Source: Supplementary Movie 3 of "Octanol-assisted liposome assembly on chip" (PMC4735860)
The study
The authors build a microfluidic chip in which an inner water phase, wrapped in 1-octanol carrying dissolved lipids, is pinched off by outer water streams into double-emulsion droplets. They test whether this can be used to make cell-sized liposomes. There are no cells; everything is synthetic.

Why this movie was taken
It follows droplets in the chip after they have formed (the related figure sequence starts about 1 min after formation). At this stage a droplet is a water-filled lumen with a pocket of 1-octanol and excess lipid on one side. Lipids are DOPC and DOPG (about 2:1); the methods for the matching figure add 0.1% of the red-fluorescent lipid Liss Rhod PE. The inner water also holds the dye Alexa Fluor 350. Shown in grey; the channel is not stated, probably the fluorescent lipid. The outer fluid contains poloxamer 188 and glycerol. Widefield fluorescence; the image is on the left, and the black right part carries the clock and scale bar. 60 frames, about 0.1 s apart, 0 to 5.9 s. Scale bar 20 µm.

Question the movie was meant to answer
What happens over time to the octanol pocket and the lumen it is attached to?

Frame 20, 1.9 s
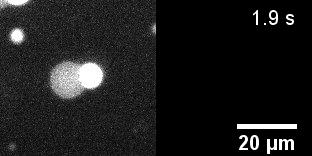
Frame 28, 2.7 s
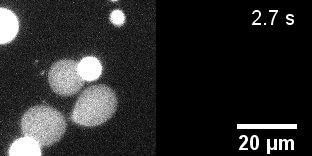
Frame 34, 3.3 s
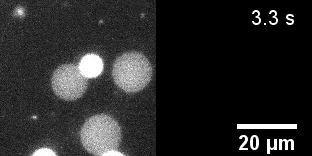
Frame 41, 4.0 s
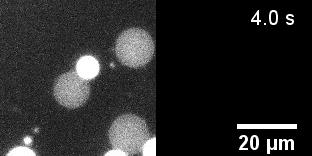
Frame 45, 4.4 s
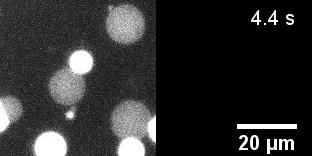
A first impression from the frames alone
The octanol pocket points downstream like a weathervane as the flow past the droplet turns. Seen: at 1.5-1.8 s a speck passes along almost the same direction in which the pocket points. By 3.5-4.0 s a speck travels about 45-50 degrees from that direction, and by 4.6-5.2 s specks travel nearly at right angles to it. The pocket turns in the same sense, by roughly 80 degrees in total. My notes called this shared shear. Inference: the flow relative to the lumen drags the octanol to the downstream side, so it could pull steadily on the contact. The slow rise in spacing may then be partly flow-assisted throughout, rather than pure dewetting with a final flow break. Stage motion does not remove this, because flow relative to the droplet is what matters.

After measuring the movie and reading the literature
Octanol pocket turns with the passing flow
In one artificial vesicle, the oil pocket that is about to leave swings about 80 degrees in the same sense as nearby drifting objects, but the movie cannot tell whether the flow steers it like a weathervane or pulls it off.

What cannot be tested comes first. One droplet turns once; no file holds reversed or stopped flow, and speck heights are unknown. Cause is therefore open.

The turn itself is real. A two-disc fit carries the pocket from 2° to 80° by frame 55, nearly all after frame 17. Drifting specks turn in the same sense: -3 to 9° up to frame 19, 19-24° in frames 20-29, 35-45° in frames 33-40. At 4.6-5.2 s two of three specks move at about 60° and one, on the pocket's side, at about 85°; the last merges with the lumen in my segmentation and was read by eye. Other objects at similar times give 12-29°, so the flow is uneven. Pocket and flow angle correlate at 0.95-0.97, but with the time trend removed 0.44-0.59.

A passive vane should lag the flow. From frame 31 the pocket runs about 11° ahead of the tracked specks and turning rate correlates negatively with misalignment. This counts against a pure weathervane, but only weakly, because the steep speck was left out and frames 45-48 have no speck link. Turning speeds up as squeezed liposomes brush past in frames 24-31, so neighbours and local shear may share the work; my vorticity estimate is too unstable to say. In Movie 2, 20 of 22 tracks have the pocket within 45° of travel, yet offset pockets show no measurable relaxation, and Movie 1 has the pocket in front from birth. Two other pairs in the main movie carry octanol at the rear.

Steady pulling is not shown. Spacing rate and speed correlate at 0.46 in overlapping windows, yet spacing grows while relative speed falls. Spacing is also ambiguous: in frames 9-17 it rises 2 µm and returns as a droplet passes, with pocket length unchanged, which is either reversible opening or tilt.

The paper already says that outer-stream shear helps separation. Its Figure 2c shows this droplet with panels from 4.2 s turned 90° clockwise, hiding the turn. A later octanol study places the pocket at the leading edge and finds that faster flow slows dewetting; unequal dumbbells align large end upstream; shear can finish detachment. What remains is a modest single example. Many isolated doublets under turned and stopped flow would decide it.

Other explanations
1. Weathervane alignment alone: about 30%, raised from my first version. For: same sense; 20 of 22 Movie 2 tracks downstream; known for unequal dumbbells. Against: from f31 the pocket is ahead of the tracked specks by about 11° (6.5-7° with all objects), and turning rate correlates -0.40 to -0.68 with flow minus pocket; no relaxation in Movie 2. That test omitted the steep speck on the pocket side at f44-53 and has no speck link at f45-48, so it is weak rather than decisive.
2. Contacts alone: about 15%. For: brushing at f10-14 and f24-31. Against: 2.2°/frame in f34-44 with no contact visible.
3. Stage, crop or image rotation: about 5%. Translation cancels relative to the lumen; an image rotation was seen only in the printed figure.
4. For the spacing, not the turn: tilt in depth, or reversible opening of the contact. Pocket length is unchanged in f9-17; the movie cannot separate the two.
5. Birth orientation: accounts for the front position in Movie 1 and may do so in Movie 2, but not for an 80° turn.

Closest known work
Nearest, PMC13102286 (opened, passages): octanol pocket gathers at the leading edge at low flow speed before separation, and faster flow slows dewetting. Same: pocket at the downstream end. Differs: high confinement, 0.1% P188, no droplet followed while the flow turns.
PMC6394751 (opened, passages): unequal dumbbells turn with the larger disc upstream. Same: small end downstream. Differs: rigid, strongly confined.
PMC13014223 (opened, passages): final detachment needs external force; shear suffices at high budding angle. Differs: other solvents, no orientation.
PMC4735860 (source, opened): same shear statement.
PMC8609574, PMC7322398: listed, not opened.
Left as new: one droplet whose pocket turns about 80° with its surroundings, and one reversible spacing excursion.

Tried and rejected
First Movie 2 segmentation mixed neighbouring pockets; replaced by single-pocket templates, which kept one false track on the scale bar. Linear-flow vorticity: unstable sign. Disc fit after f55: negative radius, discarded. Raw correlation 0.95: not used, both series trend with time. My first claims that no speck reached a right angle and that the phase test argues firmly against a weathervane are withdrawn: a steep speck merged with the lumen was missed.

